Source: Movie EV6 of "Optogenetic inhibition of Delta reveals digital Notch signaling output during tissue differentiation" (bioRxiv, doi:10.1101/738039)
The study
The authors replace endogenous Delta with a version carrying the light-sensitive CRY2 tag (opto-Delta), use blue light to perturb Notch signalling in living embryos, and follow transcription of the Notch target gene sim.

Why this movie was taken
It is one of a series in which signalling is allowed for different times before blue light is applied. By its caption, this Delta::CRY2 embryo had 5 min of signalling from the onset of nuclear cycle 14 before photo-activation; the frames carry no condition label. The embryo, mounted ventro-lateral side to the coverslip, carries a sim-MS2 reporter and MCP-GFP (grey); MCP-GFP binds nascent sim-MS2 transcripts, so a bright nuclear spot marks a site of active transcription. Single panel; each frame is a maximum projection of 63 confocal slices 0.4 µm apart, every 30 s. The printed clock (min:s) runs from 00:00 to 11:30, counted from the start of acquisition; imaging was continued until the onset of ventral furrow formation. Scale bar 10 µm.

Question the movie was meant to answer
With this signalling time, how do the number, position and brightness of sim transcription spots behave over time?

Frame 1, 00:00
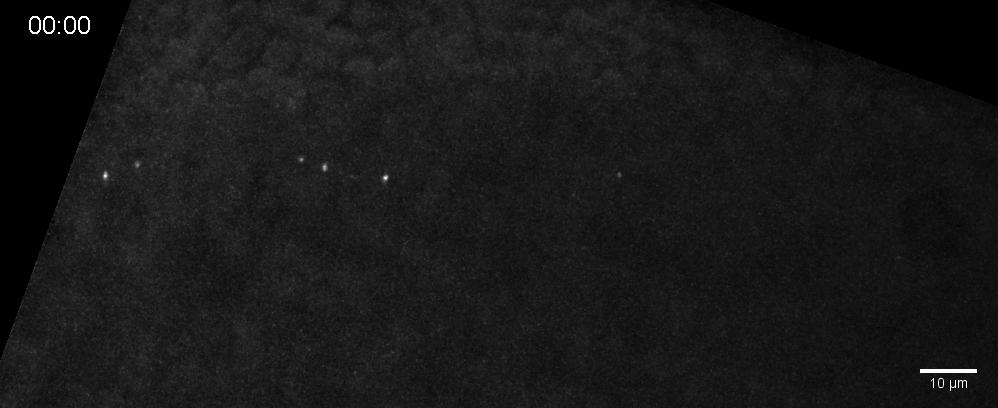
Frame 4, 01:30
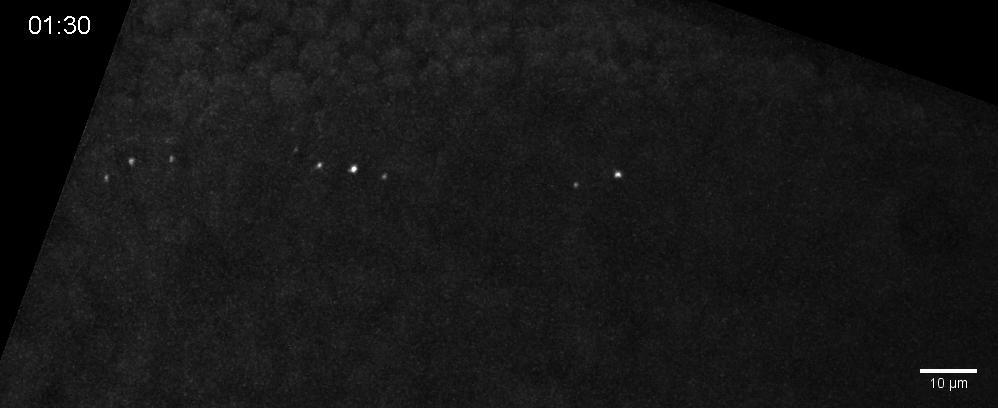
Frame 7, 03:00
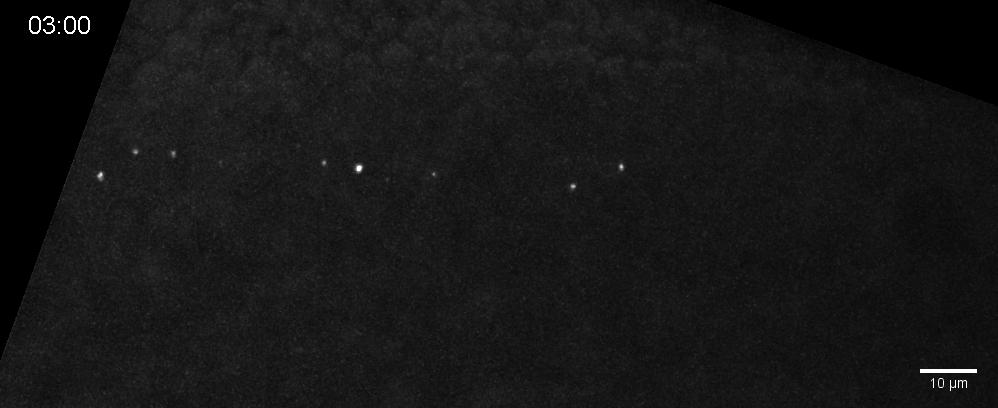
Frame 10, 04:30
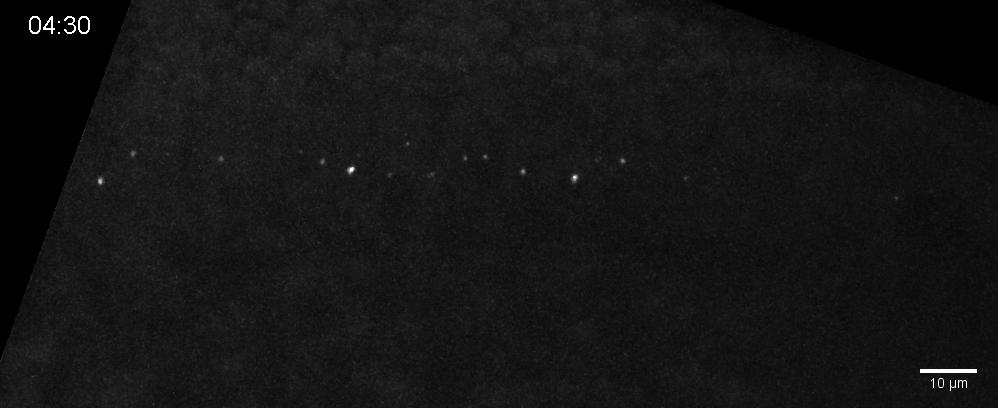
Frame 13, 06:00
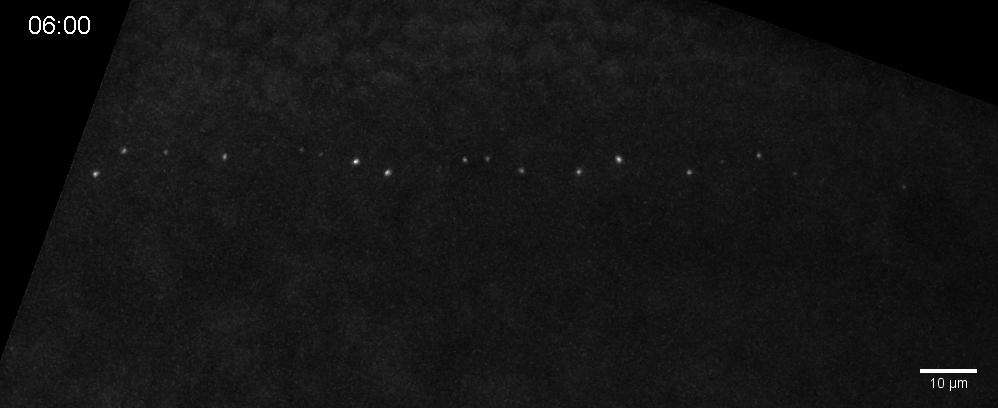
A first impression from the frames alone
The number of active sites about triples although light is probably already acting on Delta. Seen: sites rise from about six at 00:00 to about eighteen at 06:00. By the caption, photoactivation followed 5 min of signalling, and the imaging light itself probably keeps CRY2 engaged. Known: polymerase transit of about 2 min on comparable reporters (PMC6706658) means sites first firing after several minutes reflect new initiation. Inference: residual Delta activity, long-lived Notch intracellular domain, or Dorsal and Twist activity rising against partly relieved Su(H) repression could cause this. The last would need only a short Notch exposure to leave a lasting permissive state, a kind of memory. One embryo cannot separate them, and an embryo of the same series never shows more than about six sites.

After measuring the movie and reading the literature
Late gene switch-on despite light-inhibited Delta
In one fly embryo whose Notch ligand was scheduled to be under inhibiting light for about half an hour already, the number of sites visibly transcribing the Notch target gene sim rose two- to three-fold in six minutes, mostly in one half of the imaged row, and the source paper already plots this rise as the delayed, slowed onset expected from weakened Notch signalling.

The tests that would settle the cause cannot be run here: no movie measures Delta activity, Notch intracellular domain or acute cleavage block, and there is one embryo per condition. What follows concerns the rise, not its mechanism.

The mesectoderm is the single row of cells beside the mesoderm that switches on sim when mesodermal Delta activates Notch. In this embryo Delta carries a light-clustering tag and, by its caption, had only the first 5 min of cycle 14 in the dark.

The rise is real. Persistent spots go from 6 at 00:00 to 17 at 06:00, about 2.0-fold when the first two frames are averaged. Six of eight late sites tested were at background through frame 7 and then became bright. The recruitment lies mostly in the right half, 1 to 9 spots, with little change on the left, so 'whole row' is too wide. The number later dips to 11, cause untested.

It is not special to this embryo. Four of five other sim movies rise clearly, including the control with no light-sensitive Delta; the embryo lit from the start rises weakly, 3.0 to 5.5. Filming began once spots were visible, so each movie starts low. The paper plots the rise for seven embryos of this condition, to about 63% of the control level at furrow onset, and to about 34% for embryos lit from zero. Its authors read slower, later recruitment as reduced, time-integrated Notch activity.

By inference from the schedule, light preceded imaging by over half an hour, so the new spots mean new initiation; the reader was right there. Memory is less secure. Embryos lit from zero still recruit some nuclei, so the five dark minutes are not strictly required. Light reduces Delta function by more than half but is not shown to remove it, and the cross as written may leave a wild-type paternal Delta. Evidence against this leaky reading should be stated: light from cycle 14 onset restores membrane Notch and nearly erases sim in fixed embryos (Fig 3), under different illumination.

A timer through membrane growth and Twist/Dorsal priming is documented. Chromatin memory after Notch withdrawal is known in larval cells, but transcription there falls without signal. Five dark minutes nearly double the final fraction over zero, while 5, 10 and 15 min look alike; stored early signal therefore stays possible. The rise itself is in the source paper.

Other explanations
1) A lasting effect of the 5 dark minutes, as stored NICD or a permissive enhancer state: about 20% as main cause. For: final fraction about 34% at 0 min against 63% at 5 min, with 5, 10 and 15 min curves overlapping; Fig 3K nearly blank after light from cycle 14 onset. Against: 0 min live embryos do recruit (EV7 3.0 to 5.5), so the dark 5 min are not strictly needed. Required test (acute cleavage block or NICD imaging after light) cannot be run here. 2) Dorsal/Twist or cellularization-linked competence alone: about 5% as sole cause, likely as a timer. Twist/Dorsal priming and membrane growth set response timing; loss of neuralized abolishes m5/m8 activity, arguing for a Notch need. 3) Weak or uneven light in this embryo: about 4%; the right-half bias could fit, but also fits local differences in onset; untestable. 4) Focus, noise or display artefact: about 1%.

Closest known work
PMC6893285 (passages opened) is the nearest: the published version of this study, same experiment, same plotted rise; nothing remains as new in the rise itself. PMC6706658 (passages opened): sim and m5/m8 MS2 onset within minutes, primed by Twist/Dorsal, transit 1.6-2.5 min; no ligand block. PMC8543148 (passages opened): Notch-dependent onset at 30-35 min tied to membrane growth; no optogenetics. PMC8441390 (passages opened): optogenetic NICD drives sim; the opposite manipulation. PMC11087053 (passages opened): CSL and open chromatin persist for hours after Notch withdrawal in larval cells, but transcription falls and returns only with renewed Notch, so it does not show recruitment without signal. Left untested rather than new: whether 5 min of early signalling is stored.

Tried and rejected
Noise, repeated frames, saturation and fading background do not make the rise. Edge false positives inflated the first tracker (14 'sites' at frame 1), so its running total is not used. The scale-bar readout in a check failed and is unused. The reader's 'never more than about six' for EV7 is not exact: one frame reaches 8-9. Against my own first draft: '2.8x' depends on frame 1, EV7's rise is weak, and Fig 3K argues for strong inhibition. Final-frame drops in EV2 and EV5 were not interpreted.

